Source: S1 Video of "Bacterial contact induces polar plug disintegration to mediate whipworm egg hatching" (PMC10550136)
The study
The authors incubate eggs of the mouse whipworm Trichuris muris with different bacterial species in vitro, and use light and electron microscopy to ask whether and how bacteria affect egg hatching and egg structure. The eggs are ovoid, with a multilayered shell and an opening at each end blocked by a chitinous polar plug. Embryonated eggs contain a larva; unembryonated eggs lack a visible larva and have disordered contents.

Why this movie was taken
It accompanies the basic description of the hatching assay. Embryonated-egg stock was mixed with overnight Staphylococcus aureus culture (2 x 10^10 CFU/ml in the caption; the methods specify a GFP-expressing strain) and medium in a glass-bottom dish, and imaged continuously at 37°C for about 45 min with a 40x N.A. 1.3 oil objective. Single greyscale panel; no fluorescence colour is shown. White arrows were added by the authors to mark selected eggs; they have the same positions in the first and last frames. 100 frames, no printed clock, frame interval not stated. Scale bar 50 µm.

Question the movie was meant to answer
What happens to individual T. muris eggs and their contents during incubation with S. aureus, in which eggs, when, and where on the egg?

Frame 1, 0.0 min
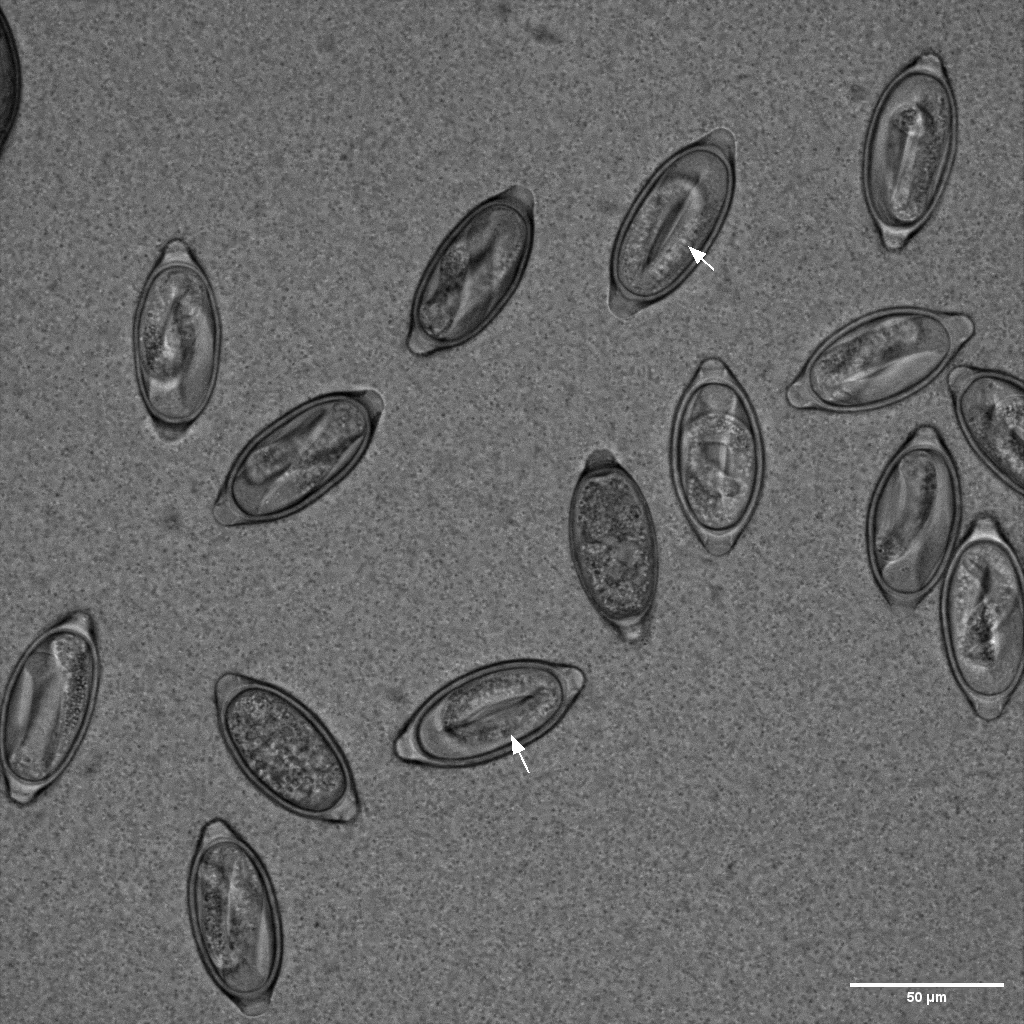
Each whipworm egg here is a sealed capsule about 70 µm long: a multilayered shell encloses the contents, and a chitinous plug closes the opening at each pole. In the mouse, dormant embryonated eggs are swallowed and normally hatch in the caecum and colon, where earlier work shows that contact with bacteria can trigger hatching and the first-stage larva leaves through one pole (PMC11819529). The shell protects the larva outside the host, so the plugs are the likely exit and the place to watch. The experiment replaces the gut microbiota with dense *S. aureus* at 37°C, to see whether plug, larva or both change, and in which order.

At the start, the eggs appear unhatched. Every pole that can be seen clearly still carries a plug, the shell outlines are continuous, and no larva lies free in the medium. Most eggs hold a larva folded back on itself, its body lengths and granules visible through the shell; both arrowed eggs are of this kind. Two eggs contain only disordered granular material and are probably unembryonated, giving an internal comparison. The fine specks throughout the medium are probably *S. aureus* cocci, with no obvious build-up at the poles. A single frame cannot show whether larvae are already moving.

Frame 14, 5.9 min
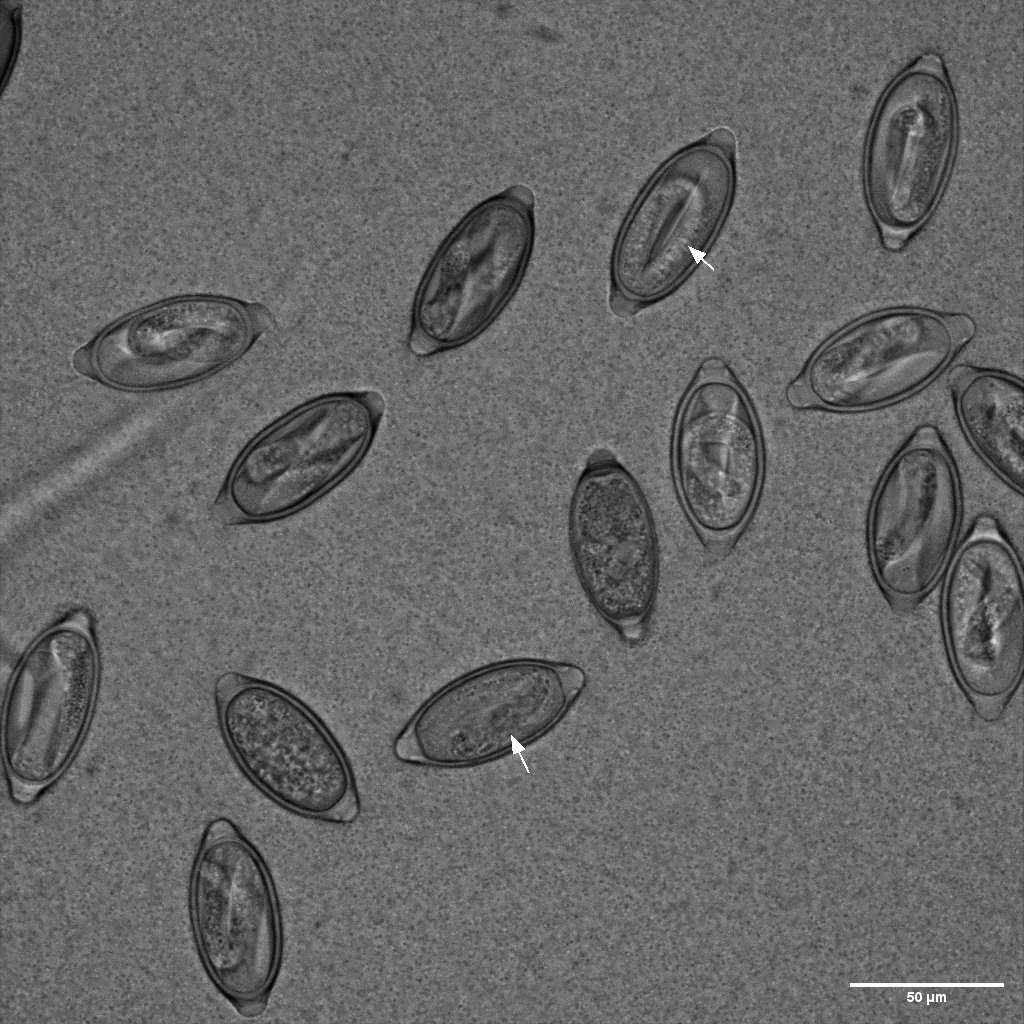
The first larva is hatching, from the egg cut off by the upper-left edge. By 2.7 min a slender body reaches into view, and at 4.1–4.5 min it runs out of that egg's pole, with its granular rear still inside, so the larva leaves end-first through the plug opening. Its bends change between frames, showing active movement, and by 5.5 min it is free. The neighbouring egg turns when the larva reaches it, probably pushed, while its own larva stays folded.

In the lower arrowed egg, the larva has become active behind both plugs. Its fold shifts from about 2.7 min, and by 5.9 min its granular body is rearranged throughout the shell. The strong light-dark contrast of the folds has also fallen by more than a third by 5.5 min, so either the coils have loosened or the fluid around the larva has changed. Here larval movement precedes any visible plug opening. The upper arrowed larva and the unembryonated eggs remain unchanged, so the response is not synchronous.

Two unarrowed eggs each show one plug with a fainter outer edge. This may be early plug breakdown, as bacterial or larval enzymes could erode chitin, but a slight tilt or focus shift could look similar.

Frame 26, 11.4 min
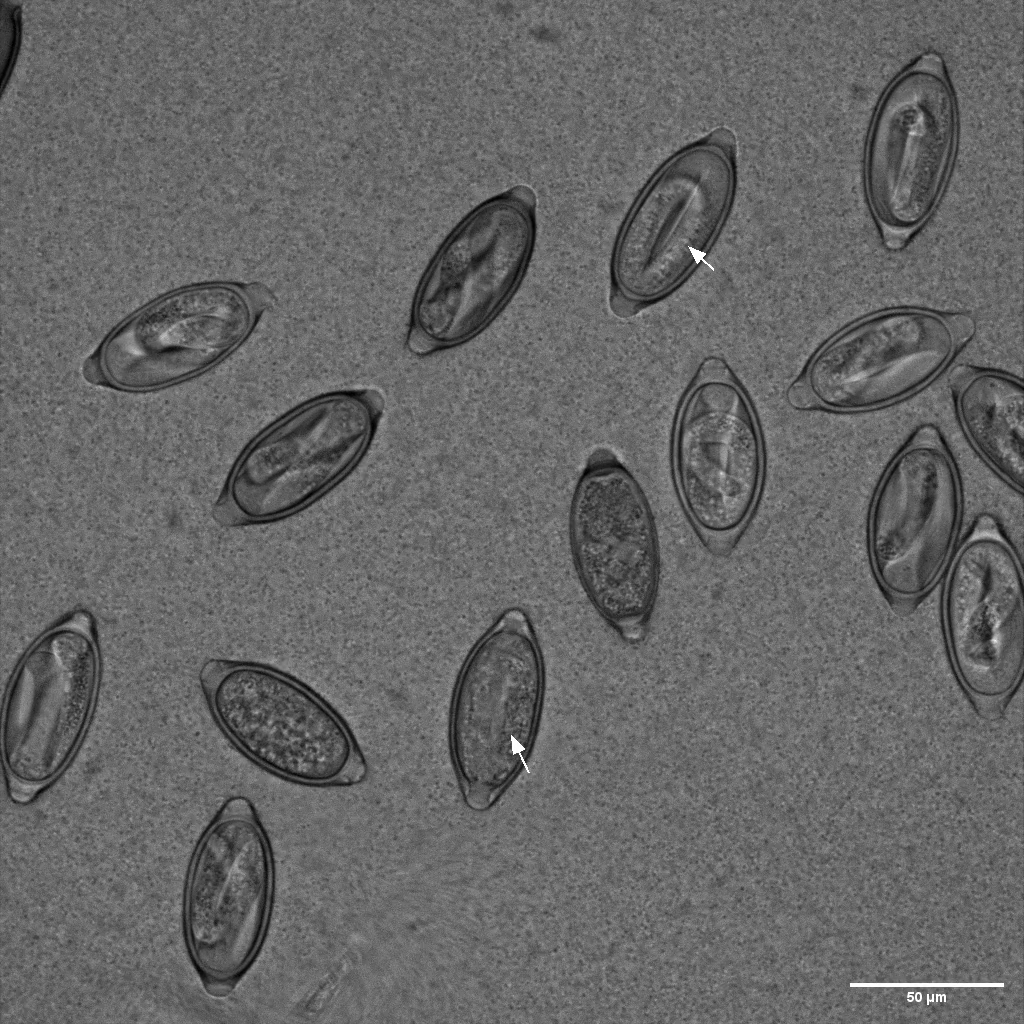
The larva in the lower arrowed egg has gone from vigorous movement to near-quiet, while both plugs still close the poles. Its refolding fades after about 7.3 min, and from then until 10.9 min the granular mass stays along one side of the capsule with only slight shifts. Activity therefore comes as a burst of about five minutes that opens no exit, followed by a lull. The larva also stays pale and low in contrast when still, so motion blur does not explain the lost contrast; loosened coils or changed internal fluid remain possible.

The same egg swings round by about 55° between 10.9 and 11.4 min and carries its granules with it on the same side. Its larva is probably not the cause: the nearby unembryonated egg turns too, and the embryonated egg below shifts, as a mostly out-of-focus body sweeps past with a slender tip in focus. This is probably a free larva stirring the medium, either the one that left the edge egg or another.

The two fainter plugs now have rounded outlines again, favouring tilt or focus over breakdown. The upper arrowed larva remains still.

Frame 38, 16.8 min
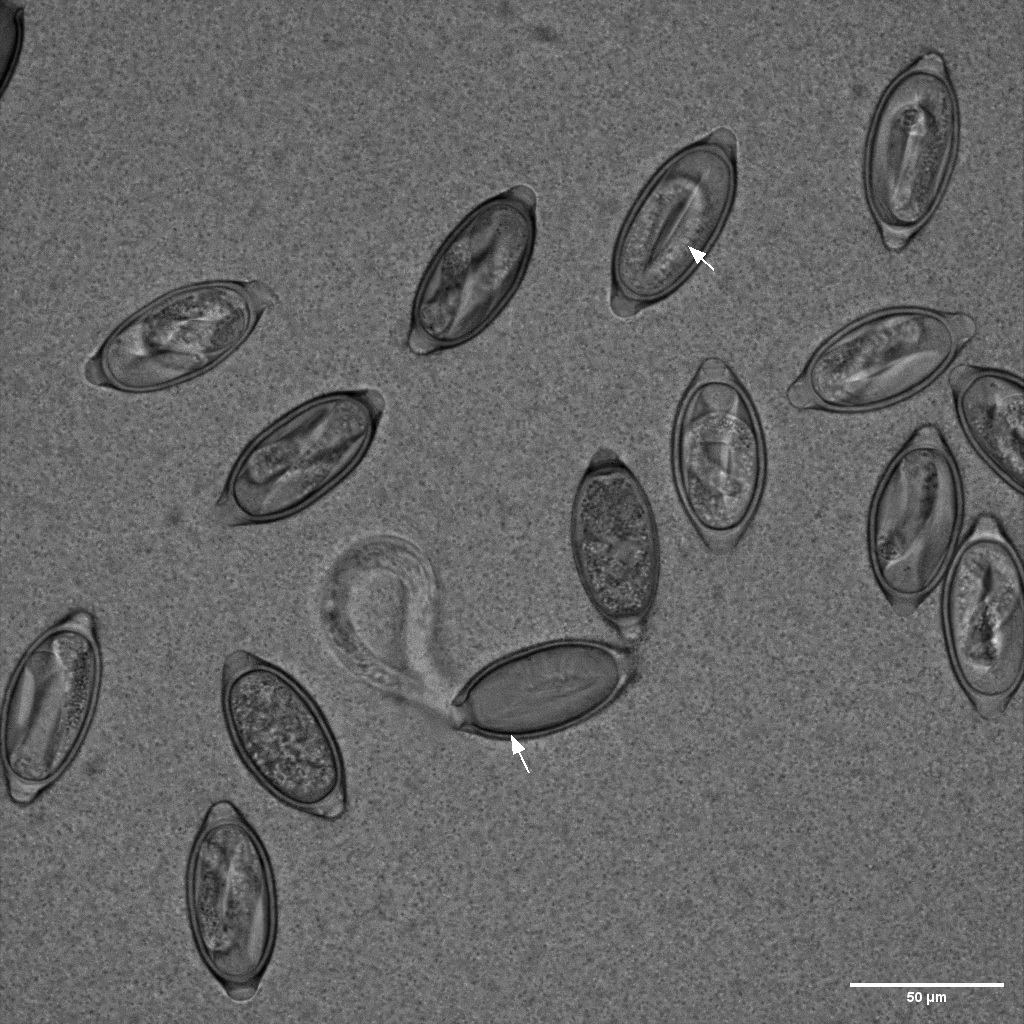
The larva in the lower arrowed egg now hatches, and plug failure comes just before exit. About ten minutes after the larva first stirred, and with only slight movement inside, the plug at one pole bulges by 13.2 min into a rounded cap beyond the shell collar, and stays that way at 14.1 min with the larva still inside. By 14.5 min the larva projects about 25 µm through that pole, and by 15.0 min about 60 µm. At 15.9 min its granular rear body trails inside the shell, and by 16.8 min the shell is empty, with only its hind tip still at the opening.

The bulge suggests a plug that has softened and yields to pressure from within, and because the larva was nearly quiet, its thrashing is not the obvious source of that pressure. In earlier work, water entry was proposed to raise pressure and the head then emerges abruptly (PMC11819529). The shell keeps its oval form, so the larva did not burst the wall. The opposite plug loses its rounded outline in the same half-minute as the head emerges, perhaps from damage or tilt.

The thrashing larva probably swings its own shell and the neighbouring unembryonated egg, whose plugs persist. Another larva, in the embryonated egg at upper left, shifts its folds from about 13.2 min; the upper arrowed one remains still.

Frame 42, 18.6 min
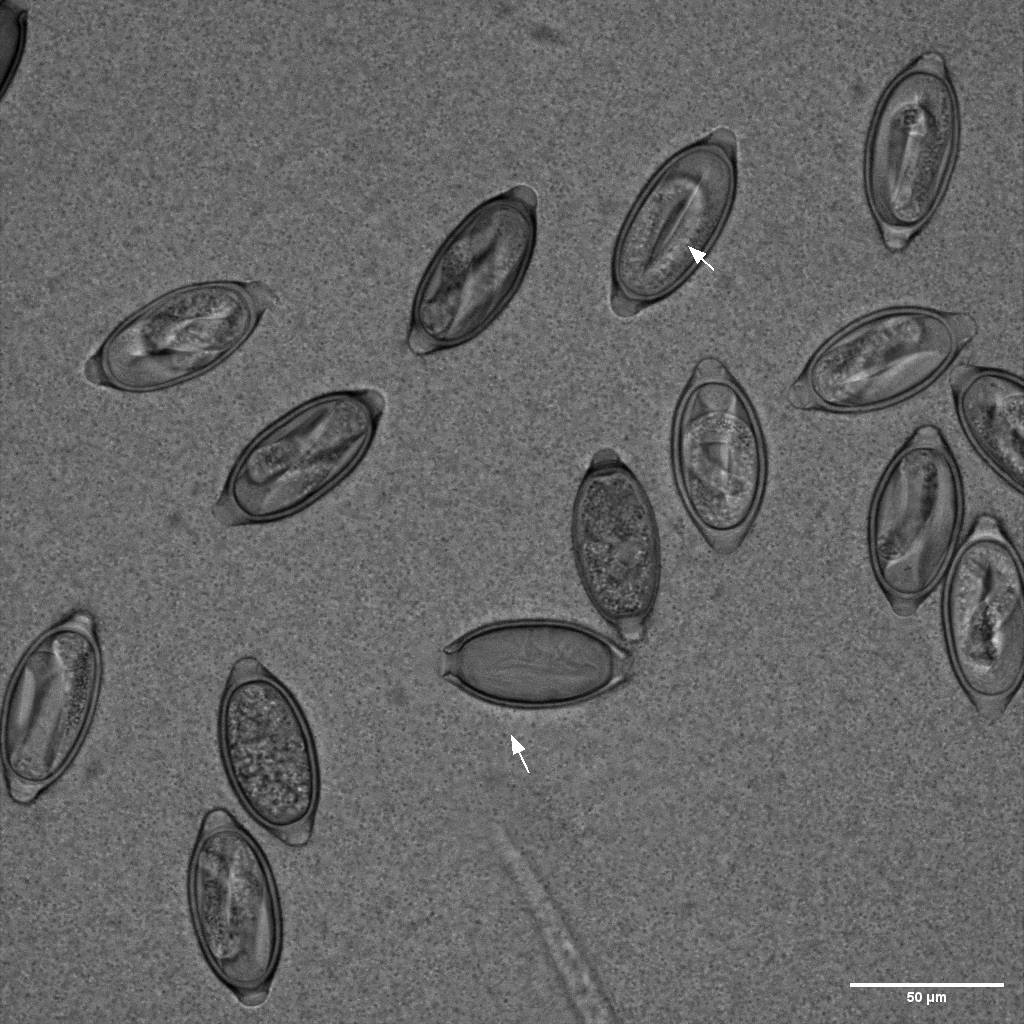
The larva from the lower arrowed egg completes hatching and swims free. It is clear of the exit pole by 17.3 min, stretched roughly 150 µm across the top of its old shell, and then bends, coils and straightens on its way out of view. Its body is more than twice as long as the egg, so the tight folding inside was needed to fit it, and strong body bending probably helped pull the last part through the narrow opening.

The empty shell keeps its oval shape and shows only faint folds, perhaps remnants of inner membrane. The exit pole is now an open, flat-ended collar. The opposite pole also lacks its rounded plug and looks ragged even after the shell turns, making tilt less likely. Plug loss may therefore not require a larva passing through, though internal pressure could also have damaged it.

The unembryonated egg beside it keeps both plugs, as does the upper arrowed egg, whose larva stays still.

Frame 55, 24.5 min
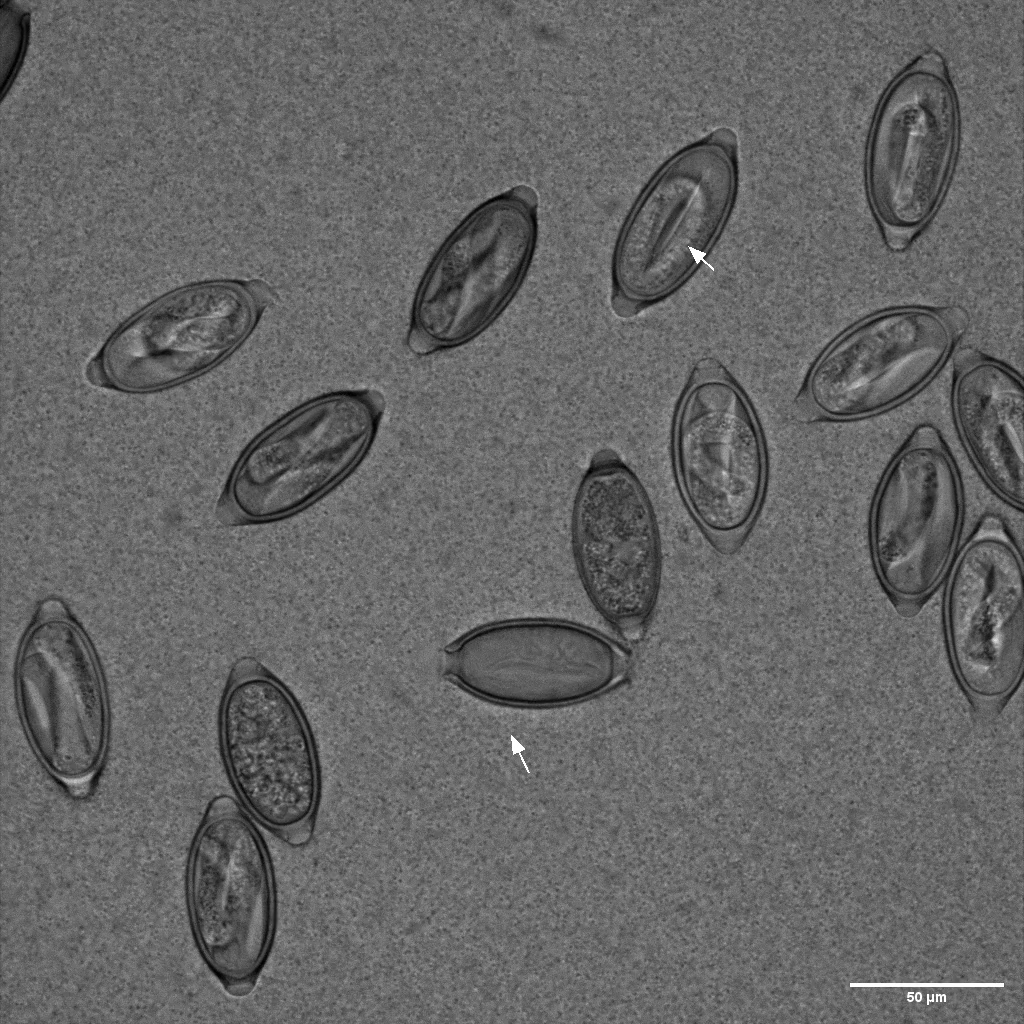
No further larva hatches in this interval, so hatching remains staggered even though all the eggs share the same bacteria and temperature. The upper arrowed larva keeps its fold between two closed plugs, and the upper-left larva that had begun shifting now holds the same posture at both ends of the interval. A bout of movement therefore does not lead straight to exit. Eggs probably differ in how far their plugs have weakened or in how ready their larvae are.

The main movement is passive. The embryonated egg near the left edge swings round between 23.6 and 24.5 min, with its larva's folds largely preserved. A faint blurred disturbance beside it at 23.6 min is probably a free larva passing out of focus.

The vacated shell stays oval, showing that the wall is stiff enough without a larva inside. Both unembryonated eggs keep their plugs and granular contents. A few plugs on the right look fainter at the tip, but those eggs also shifted, so erosion is not established.

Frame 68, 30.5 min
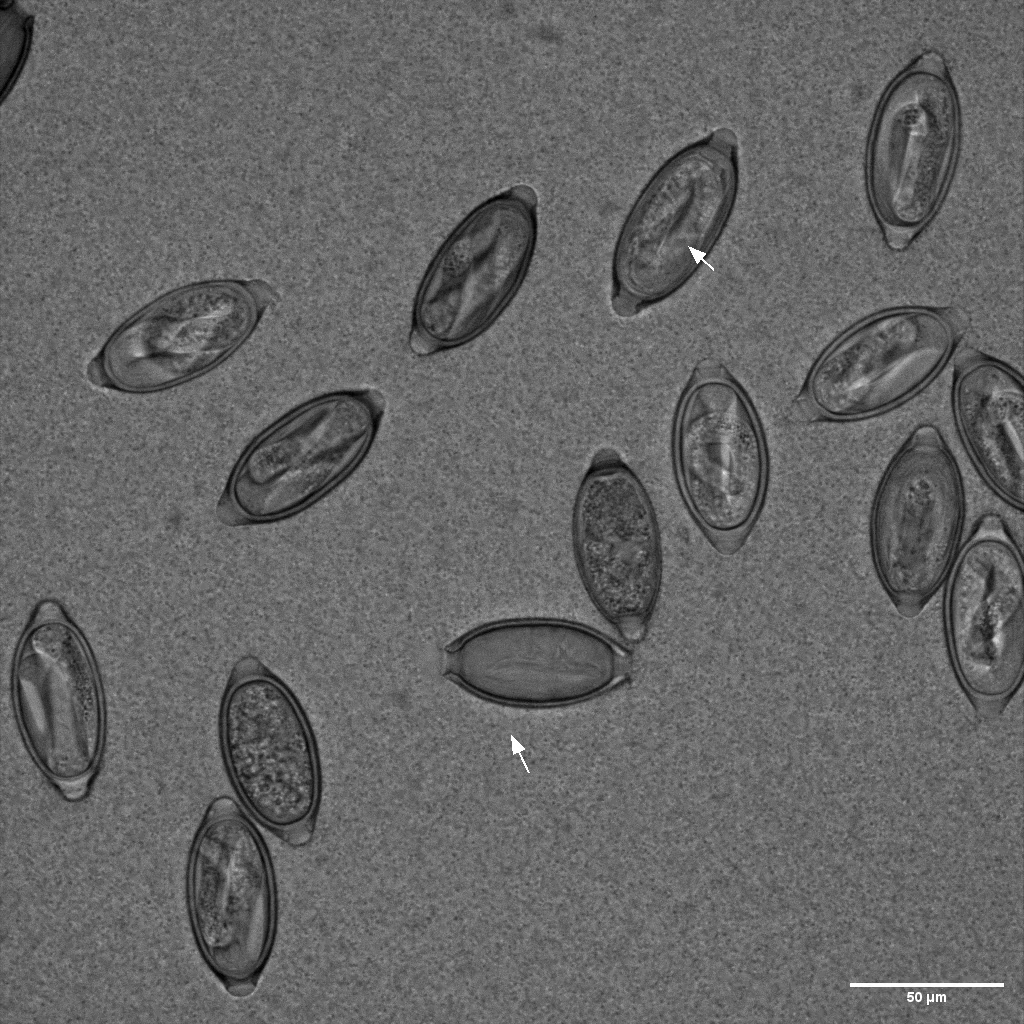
Two more larvae become active inside closed eggs, so the second arrowed egg now begins the sequence that preceded hatching in the first. The upper arrowed larva and the larva in the embryonated egg nearest the middle of the right-hand cluster first stir in the same half-minute, at about 26.5 min. The cluster larva refolds completely by 27.7 min, and its granules collect near one pole by 30.5 min. The arrowed larva keeps its long fold until about 29 min; the fold then shortens and shifts, and its granules reach into the previously clear space near one pole.

Both shells stay almost still, so these are active larval movements rather than passive turning. A third larva, in the egg beside the upper unembryonated one, shifts slightly at 26.5–27.5 min and then stops with its folds intact. All four plugs of the two active eggs remain in place without a clear bulge, again putting activity before visible plug opening. The cluster egg's fold contrast has already dropped by about 40%, as in the first arrowed egg.

The trigger is not visible. A near-common start could be chance or a shared disturbance; bacterial contact at the plugs may already have changed what reaches each larva. Both unembryonated eggs stay unchanged, plugs included.

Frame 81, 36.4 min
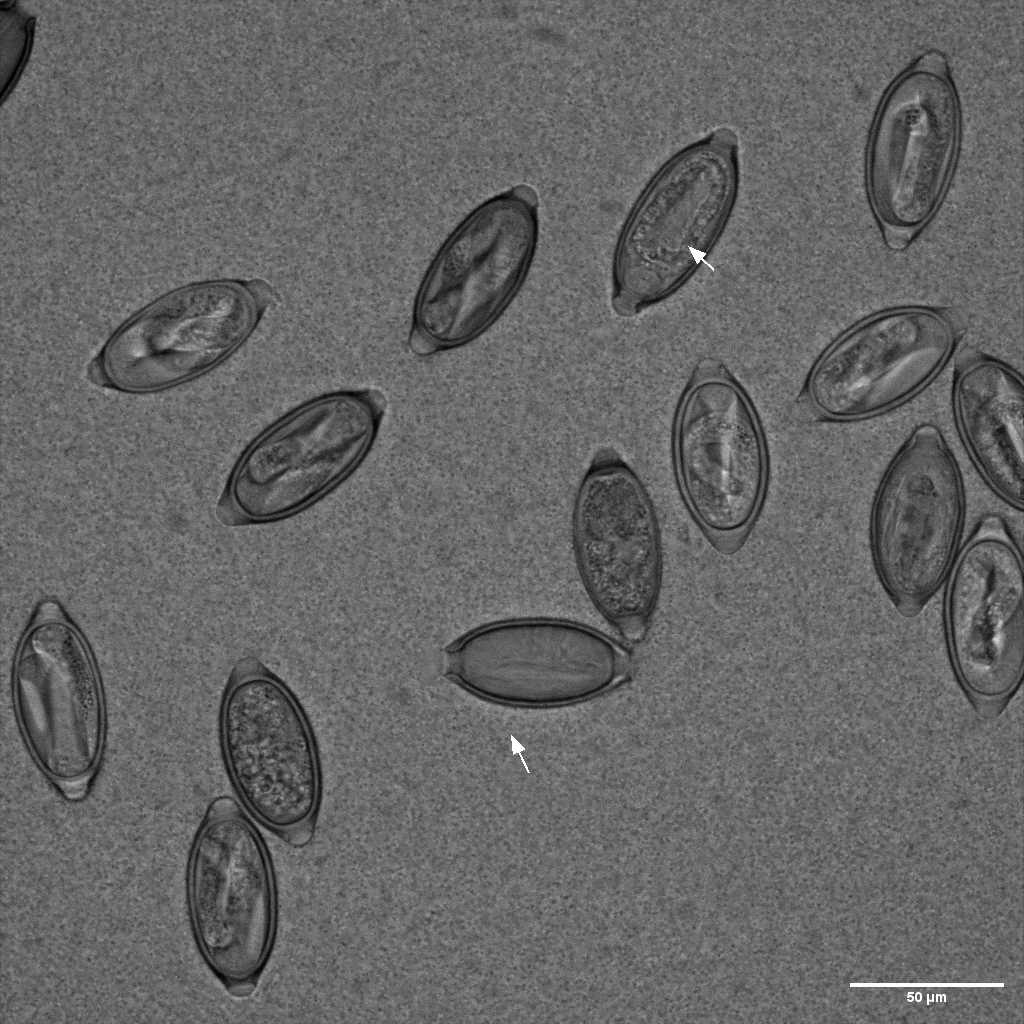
The two active eggs now diverge: the upper arrowed larva keeps moving, while the larva in the middle egg of the right-hand cluster falls still after a burst of about five minutes. In the arrowed egg, the long fold breaks up between 30.5 and 32.3 min. By 33.6 min the larva's granular body runs around the inner wall, leaving a clearer centre, and its movement weakens after about 34 min to slight shifts. The cluster larva's granules already form a compact patch near one pole and stay in place from about 32 min onward. The first arrowed larva also had a lull after its first burst.

In both eggs the strong light-dark contrast of the folds has fallen by roughly half, and in the cluster egg it stays low while the larva is still, so motion blur is not the cause. Loosened coiling could explain this, but the fluid around the larva may also have changed. In other nematodes, a more permeable eggshell loses trehalose and takes up water, which releases the larva from dormancy; that is only a guess here.

The upper-left larva stirs again until about 32.3 min, but keeps its contrast and settles back into its folds. Both active eggs keep their plugs without a clear bulge, about ten minutes after first stirring. The unembryonated eggs are unchanged.

